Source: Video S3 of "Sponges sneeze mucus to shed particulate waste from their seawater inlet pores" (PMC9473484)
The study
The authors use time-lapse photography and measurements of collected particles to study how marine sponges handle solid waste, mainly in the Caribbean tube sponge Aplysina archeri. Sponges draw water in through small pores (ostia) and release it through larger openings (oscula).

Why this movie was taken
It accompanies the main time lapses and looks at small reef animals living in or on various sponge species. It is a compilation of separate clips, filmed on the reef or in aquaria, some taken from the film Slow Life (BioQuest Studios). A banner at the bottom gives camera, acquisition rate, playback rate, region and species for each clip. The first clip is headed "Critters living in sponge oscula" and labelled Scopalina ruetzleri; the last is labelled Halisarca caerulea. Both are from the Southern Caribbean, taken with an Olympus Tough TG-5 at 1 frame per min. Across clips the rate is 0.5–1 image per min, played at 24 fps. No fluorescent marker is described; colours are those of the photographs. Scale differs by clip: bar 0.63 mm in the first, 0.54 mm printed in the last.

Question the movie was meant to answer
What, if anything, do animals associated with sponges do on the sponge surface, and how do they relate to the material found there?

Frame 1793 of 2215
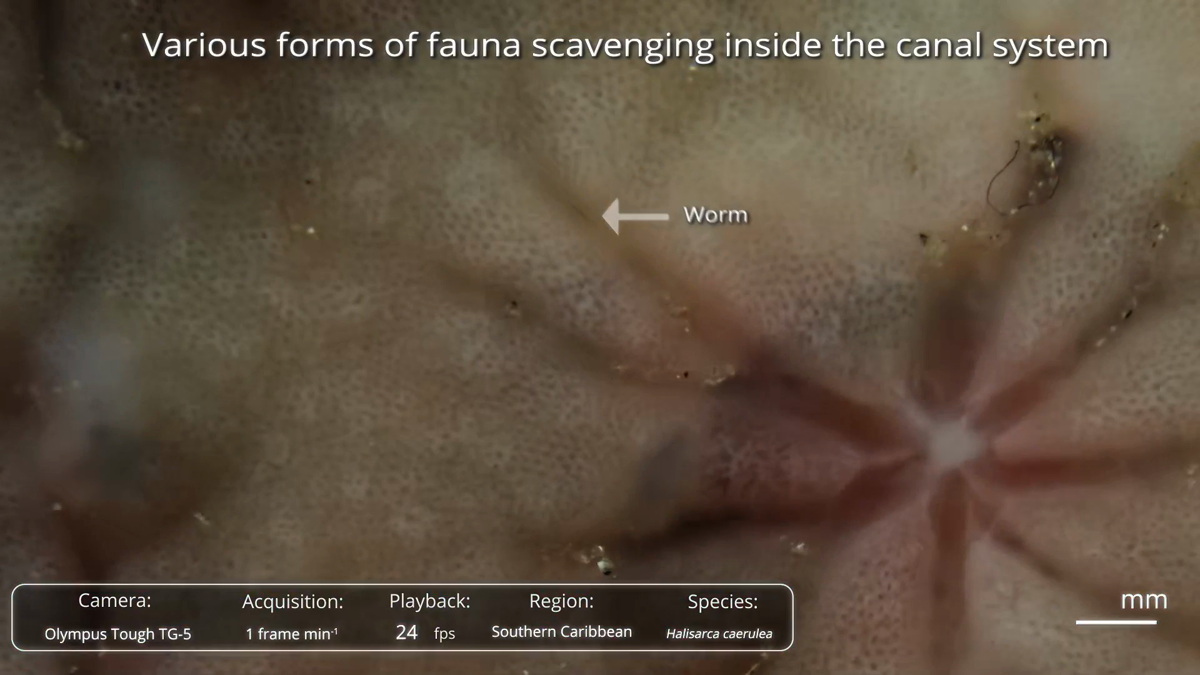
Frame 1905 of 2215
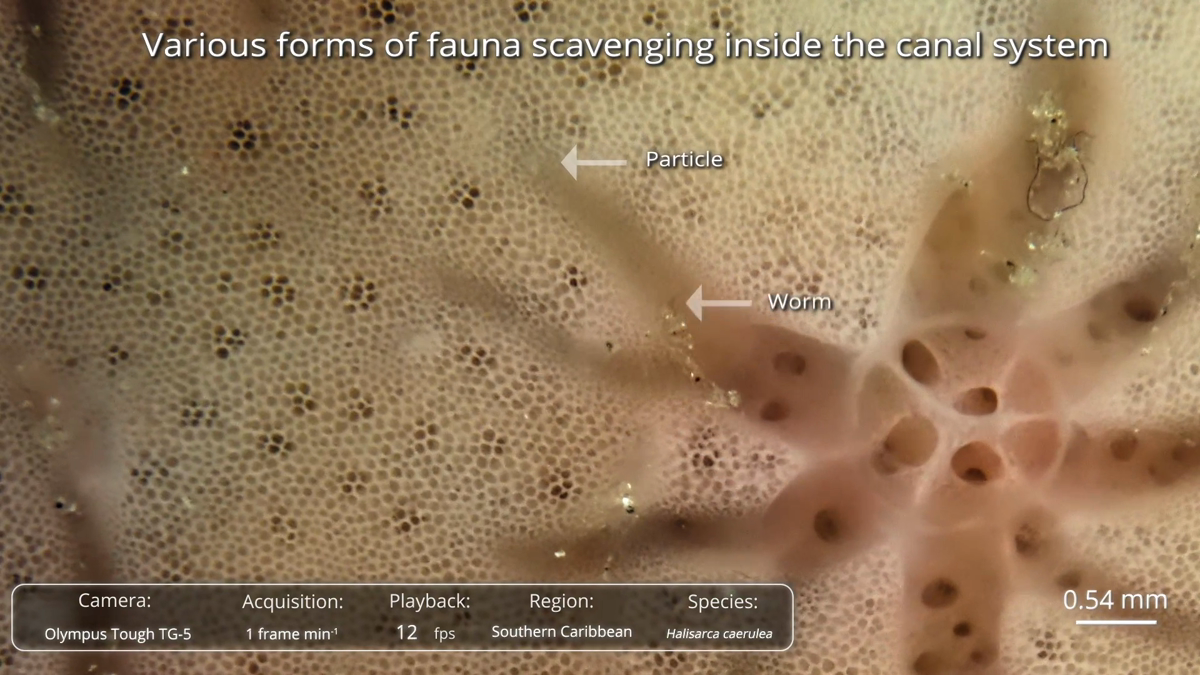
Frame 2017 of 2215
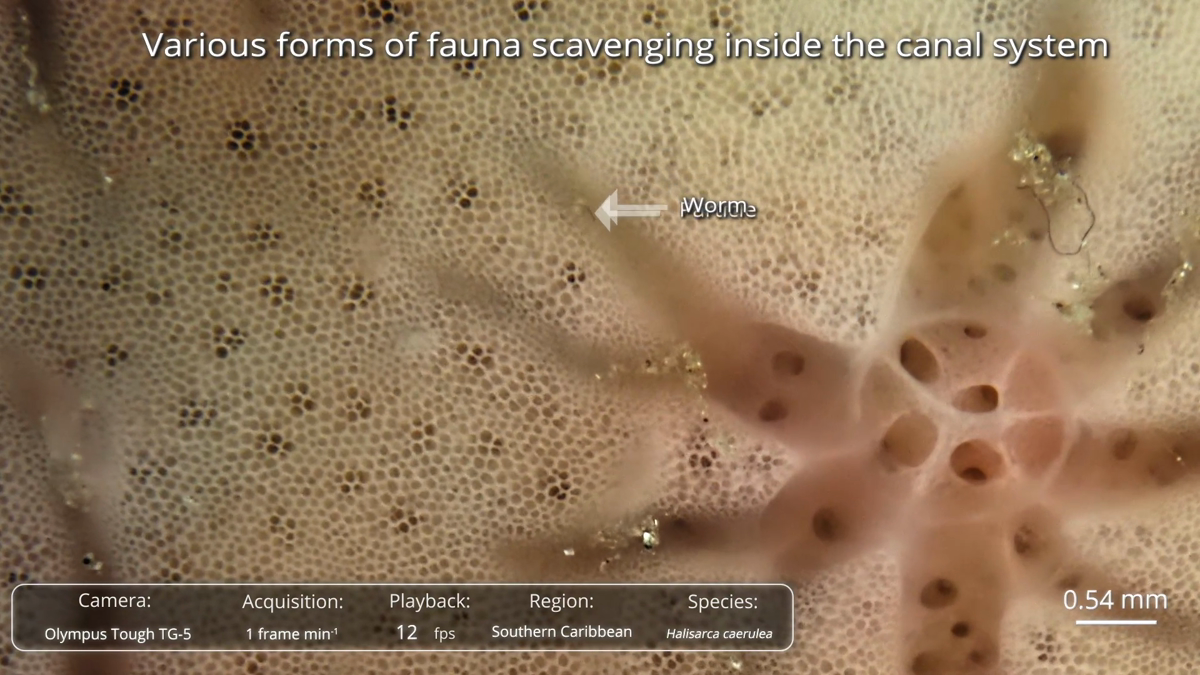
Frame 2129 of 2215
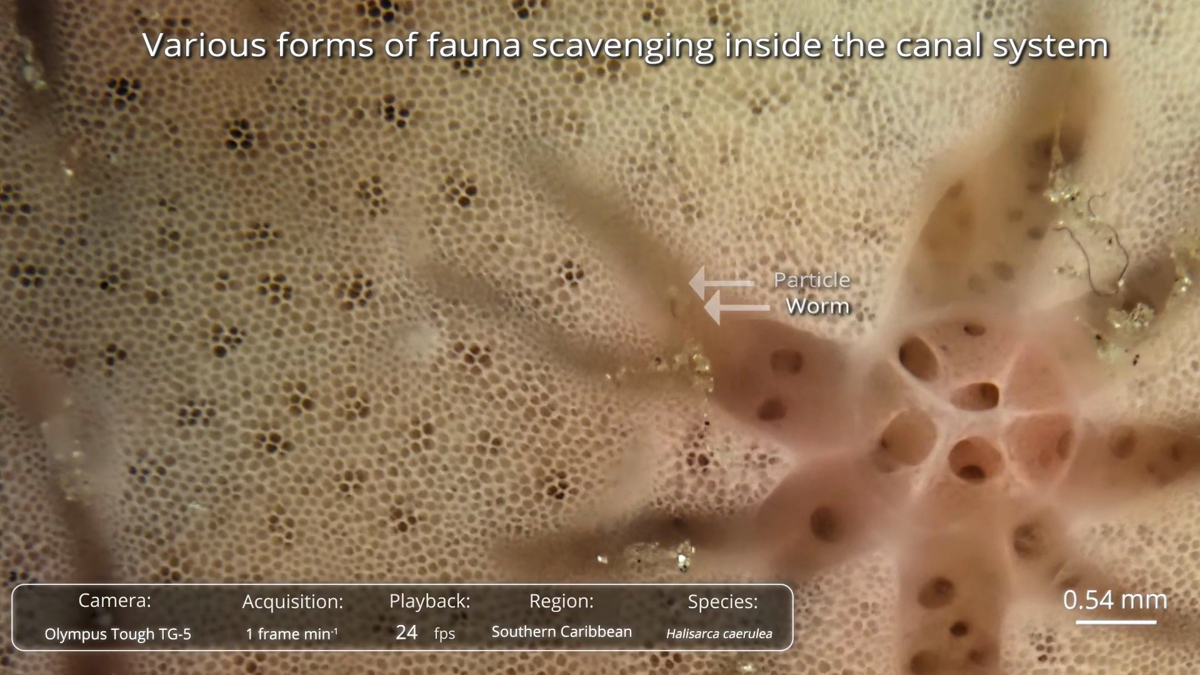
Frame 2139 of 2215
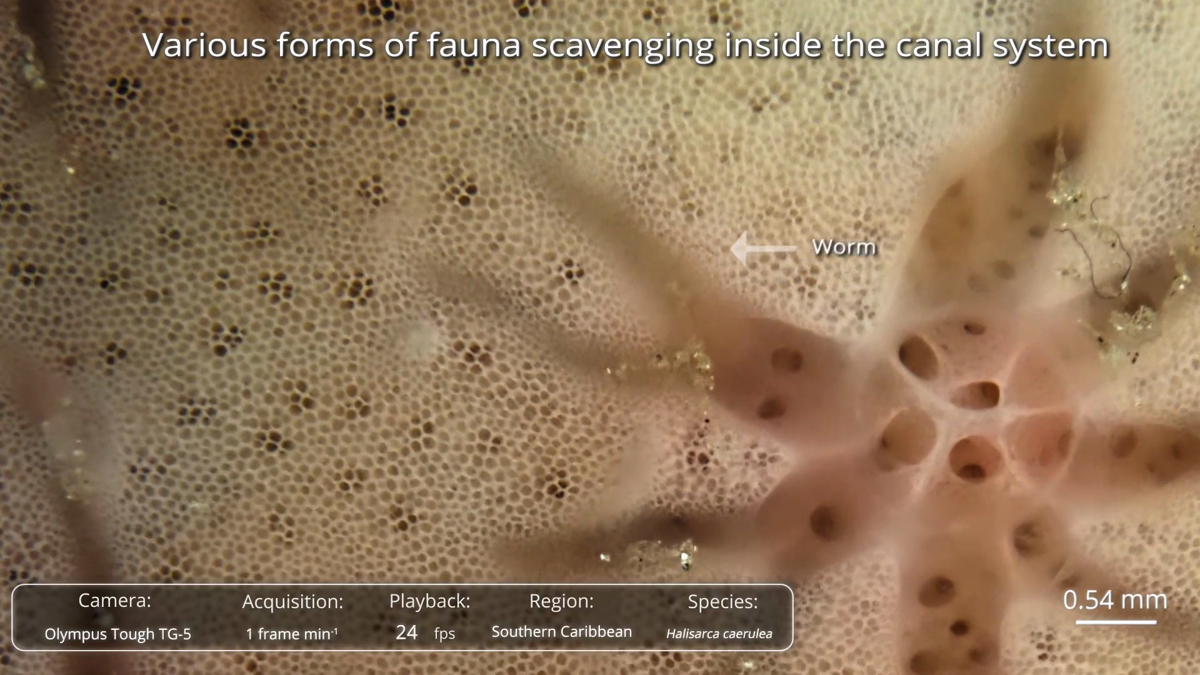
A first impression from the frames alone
A raft of surface material crosses open ostial skin for over a millimetre, away from the osculum, then slows and stops. Seen: one bright grain moves steadily in one direction from 1793 to about 2129 while the ostial clusters around it keep their places. I estimate roughly 1.5 mm in total from the scale bar, much more than the 0.5 mm in my notes, which covered only 1905-2017. A separate dark speck (clear by 1933) and a tinted fuzzy patch drift the same way, and the patch ends up next to the grain. Allowing for the slower playback, the raft moves about 10 micrometres per minute early and only a few late, then stalls near a dark fold that already holds pale clumps. Inference: a cohesive surface film, probably mucus, carries material over working inhalant skin to a collection point. Several objects sharing one path, on a skin that does not move, fit this better than loose sediment in surge. No mucus is visible.

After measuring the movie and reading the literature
Debris raft creeps across a sponge's feeding skin
On one Halisarca caerulea sponge, one small patch of debris slid about 1.5 mm and turned almost as a stiff piece over skin full of open intake pores, which resembles the mucus transport that the authors report in another sponge, although no mucus can be seen here.

Some tests the claim needs cannot be done here. There is no mucus stain, no beads and no tilted sponge, so what carries the debris, and what drives it, stays untested. My two attempts to test whether debris gathers at lines failed, because the measure did not detect clumps that the eye sees. I therefore drop the gathering claim.

What is seen is this. Halisarca caerulea is an encrusting sponge with a net of intake pores on its outer skin. In the last clip of Video S3, far from the labelled worm and particle, one grain moves 1.49 mm net over open pores while the pores hardly move. A dark speck stays about 300 um from it, at 44.4 +/- 1.0 px over 67 frames, while the pair turns more than 100 degrees and partly back. A faint pink patch lies beside them. This is one raft, in one clip, of one individual.

Several results limit the first reading. The raft slows but does not stop for good: after the contraction it moves back about 95 um relative to the pores. Its spacing was larger before frame 1865. Near-constant spacing is also not special, since other debris groups are almost as cohesive. Debris elsewhere moves too, in several directions, and a shuffled-frame control gave 6 tracks against 138, so this movement is not tracker noise. The spread of tracks fell in three of four testable groups but rose in the largest. Five of seven groups have a downward component in the image, so gravity or current over unknown relief is not excluded, although one direction alone cannot explain the raft.

The nearest paper is the source itself, which I opened. It reports mucus highways on Aplysina archeri that carry particles to junctions, with similar shedding in Chelonaplysilla (Figure 1), and I see the same in Video S1. Figure 3, Figure S1 and the searches of both supplements show no Halisarca transport. Seven searches found none either. What is left as new is one measured case in another sponge, about ten or more times slower than the A. archeri mean, with an uncertain time scale.

My reading is that the same kind of surface transport carries this raft, at about 70%. A tissue flake moved in the same way, or less likely a slow animal, remains possible. Beads and a mucus stain on a tilted Halisarca in still water would decide.

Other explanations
1. Shed tissue or cuticle flake carrying both specks, moved by the same surface drive: about 14%. For: near-rigid, pink tint. Against: nothing decisive. 
2. A slow living thing such as a foraminiferan or flatworm: about 9%. For: pink tint, later reversal; in the other four debris groups no clear reversal was seen, though that tracking was poor. Against: near-constant shape, and ordinary debris moves at similar rates. 
3. Gravity, surge or currents over curved relief: about 6%. Against: groups move left, up-left and down-right at once. For: six of seven group directions are not the raft's, five of the seven share a downward part, and tilt and relief are unknown. 
4. Drift, focus or splice artefact: about 1%. Pores in the mid and left regions shift by about 3 px between 1853 and 2125, against 221 px of travel.

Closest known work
Nearest: PMC9473484 (opened): mucus highways over ostial skin to junctions in A. archeri, similar shedding in Chelonaplysilla. Same: debris moving across inhalant skin with a later contraction. Differs: species, slower rate here, no measured rotating raft there in the parts read. Left as new: one measured Halisarca case. 
PMC12626907 (passages opened): ciliary movement of beads and mucus on Oscarella; different class and mechanism. 
PMC4188633 (passages opened): Halisarca caerulea detritus collected from pots and from the sponge surface; no motion. 
PMC5457416 (passages opened): mucus trails on Lamellodysidea after sediment; no tracking in the parts read. 
PMC5694653 (search listing only): sediment response of Ianthella basta. 
Seven title-and-abstract searches found no surface transport reported for Halisarca.

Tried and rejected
Gathering, test 1: 49 tracks left of x = 900 start 'off-line' by my density measure and 3 end above its threshold. Test 2: 36 of 37 full-length tracks start 'off-line' and 0 end on debris. In both, the thresholds taken from bare skin (61 and 495) lie above most or all known clumps, so the measure cannot see a case that is visible by eye. These results do not support gathering and do not refute it. 
Spread of tracks: it falls in 3 of 4 testable groups (37 to 30, 56 to 33, 43 to 34 px) and rises in the largest, top right (54 to 59; n = 18). The raft had too few tracks. 
Reversal in other groups between 2173 and 2201: no clear reversal in the other 4 groups, but pore matching was unreliable at top right and debris matching read zero before the contraction at left lower, where tracks do move. 
First linker run returned nothing. Projection of the zooming parts of S1 and S2 was unusable. 
My earlier statement that off-line grains end at existing lines is withdrawn as a result: it came from two tracks chosen by eye.

